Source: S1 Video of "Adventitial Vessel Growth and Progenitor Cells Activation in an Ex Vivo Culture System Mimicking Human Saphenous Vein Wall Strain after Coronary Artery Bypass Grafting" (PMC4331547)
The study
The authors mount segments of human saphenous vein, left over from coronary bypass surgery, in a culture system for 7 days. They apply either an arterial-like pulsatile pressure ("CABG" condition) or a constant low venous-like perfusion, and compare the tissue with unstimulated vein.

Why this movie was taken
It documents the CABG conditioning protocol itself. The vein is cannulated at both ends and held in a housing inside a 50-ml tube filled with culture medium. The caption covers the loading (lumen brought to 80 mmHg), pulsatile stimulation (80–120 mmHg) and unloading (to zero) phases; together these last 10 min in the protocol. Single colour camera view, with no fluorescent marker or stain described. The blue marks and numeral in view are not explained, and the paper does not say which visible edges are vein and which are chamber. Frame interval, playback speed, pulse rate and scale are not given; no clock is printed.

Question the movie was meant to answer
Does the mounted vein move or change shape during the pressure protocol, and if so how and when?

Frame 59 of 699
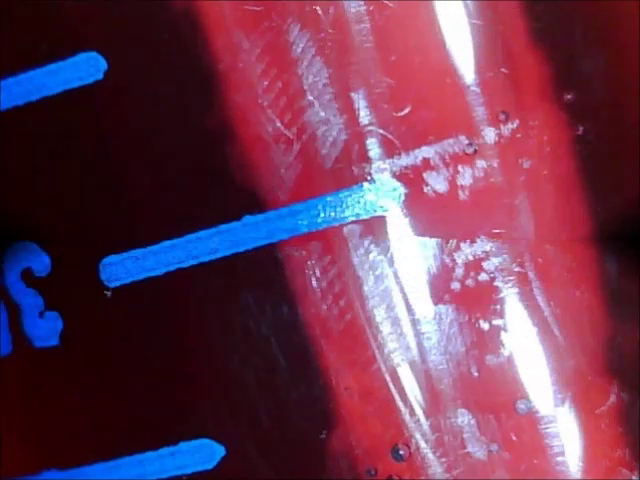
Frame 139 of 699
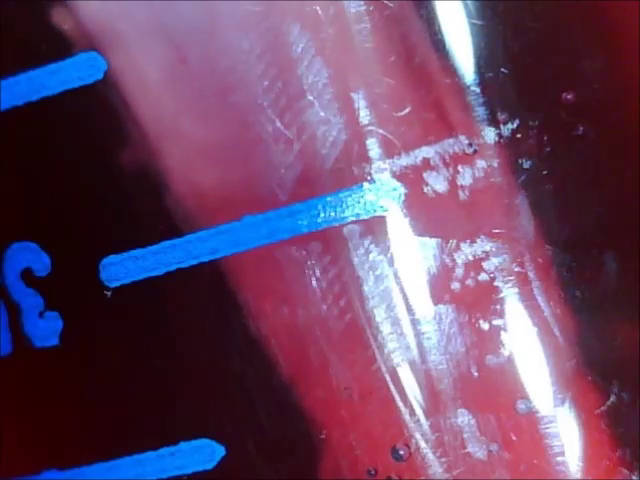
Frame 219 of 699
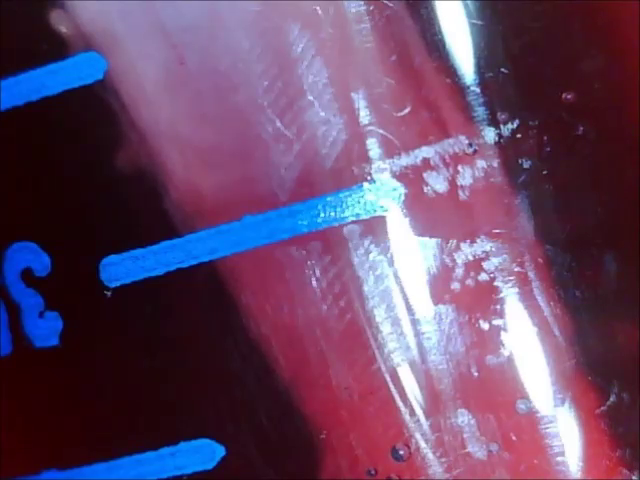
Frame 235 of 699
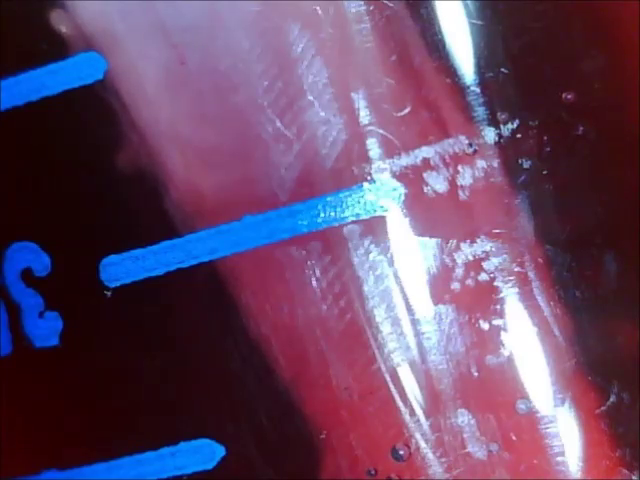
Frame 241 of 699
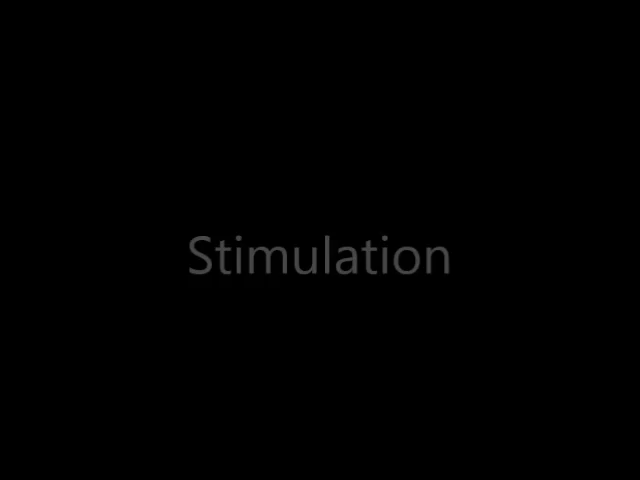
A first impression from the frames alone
Pressure makes the mounted vein swing sideways and tilt reversibly, instead of visibly widening. Seen: both edges move the same way past stationary tube marks. The upper stretch moves about a third of the vein's width and the lower end about a third as far, and the motion reverses on unloading. Inference: pressure lengthens a vein held at both ends until it bows sideways. Known: pressurised vessels held at both ends can buckle. It matters because a bent graft segment would carry uneven strain and flow around its circumference, so a 'CABG' versus venous comparison might include bending as well as pressure and pulsation. The background does not mention bending.

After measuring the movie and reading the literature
Pressurised vein graft swings sideways in its chamber
In the one vein filmed, filling to arterial pressure swung the visible part sideways and tilted it by about 11-13 degrees without making it look wider, and releasing the pressure swung it most of the way back; whether the vein bends or just tips is not shown.

What could not be shown comes first. The movie covers one vein, one loading, one unloading and six pulses, and never shows the cannulas. A test for bending within the view did not support it, and no test of cause is possible without pressure or full length.

The vein is human saphenous vein, tied at both ends in a culture tube. The paper draws it as a straight tube swelling evenly between fixed ends (Fig 1A). On film, as pressure rises, both edges move to the same side past tube marks that stay fixed. The left edge moves 149 px near the top and 26 px near the bottom; the right edge 76 to 33 px over its measurable rows. The vein goes from almost parallel to the tube to about 11 degrees off it. On unloading 81-92% of the shift is recovered, and the final position differs from the start by at most about 7 px. Across its axis the vein is about 4% narrower at the two places measured; along image rows it is 6-7% wider because it is tilted. The reader's observation is therefore right, with the amounts adjusted.

During pulses both edges sway together in 6 of 6 cycles, by about 0.75 px, with a smaller width change of 0.09-0.38 px; static edges move 0.036 px or less. This sway is seen. It does not shrink towards the lower end as the loading swing does, so it is not evidence for the same bow.

The leading explanation is that the vein lengthens and bows between its ends, at about 55%. The loading shift extrapolates to zero just below the frame, as for a held end, and about 1% extra length would suffice (inference). Against it, displacement fits a straight line as well or better, and the two edges disagree on where tilt changes most. The housing or a fitting tipping inside the tube remains open at about 28%. Paling of the swinging part suggests movement towards the camera (inference).

'Instead of widening' is too strong: the tube acts as a lens, and a flattened vein rounding up could hide distension. The paper reports a larger luminal perimeter after seven days (Fig 2), a different measurement.

Sideways buckling of pressurised vessels is known (PMC8414815); vein buckling appears by title in a paper I could not open. The source figures and S1 document show no measurement of sideways motion. What is left is a caution about this device, from one vein.

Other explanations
1) Vein plus housing, or one fitting, tipping or shifting in the tube as tubing pressurises: FOR, nearly linear displacement, no fitting in view, and a pulse motion of similar size at all rows. AGAINST, both fittings share one housing and cap, inference from photographs. About 28%; not excluded.
2) Slack, twist or a side branch straightening or untwisting on filling: FOR, stump and bump appear at the upper left edge. AGAINST, the unloaded vein already lies along the tube. About 12%.
3) Camera, tube or splice artefact: marks steady within the clip, static edges 0.036 px or less during pulses. Under 2%.
4) Optics: the liquid-filled tube acts as a lens (established knowledge), so pixel size is uneven. It cannot make both edges pass static marks in one direction, but could hide real widening; a flattened vein rounding up could too. Brightness rises with the pulses and correlates with both edges (-0.67 to -0.91). Blooming would push the edges apart, not both left, so it does not explain in-phase motion, but it could bias the small width change.
The remaining ~3% is unassigned.

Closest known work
PMC8414815 (opened) is the nearest opened. Same: long vessels held at both ends bend sideways above a critical lumen pressure, lower with less axial tension. Differs: theory and simulation of arteries. Left as new: only that 1 saphenous vein in this device visibly swings sideways under its arterial protocol; not the mechanics.
Martinez 2010, 'Mechanical buckling of veins under internal pressure' (PMC2896067), cited there, is by title closer but not available, content unchecked. PMC3327784 (pulsatile buckling) not available (34). PMC4306115 (opened by keyword, no match): buckling of model stenotic coronary arteries. PMC7052885 (opened by keyword): later saphenous vein work with a custom bioreactor; passages returned treat strain, none mentions bending. PMC3148203 (abstract only): not opened.

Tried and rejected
Fixed red threshold for edges failed near marks, glare and scratches; replaced by half-level edges. Left row 160 and right row 165 were unstable and dropped. The first report's statement that pulses support the bow is withdrawn: amplitude does not fall towards the pivot. Its '75-96%' return is corrected to 81-92%, and 'glare does not show that motion' to a trace under 0.01 px s.d. Loading and unloading clips hold repeated frames, so timing was not interpreted. No absolute scale or pulse rate in Hz: scale and playback speed are not given.

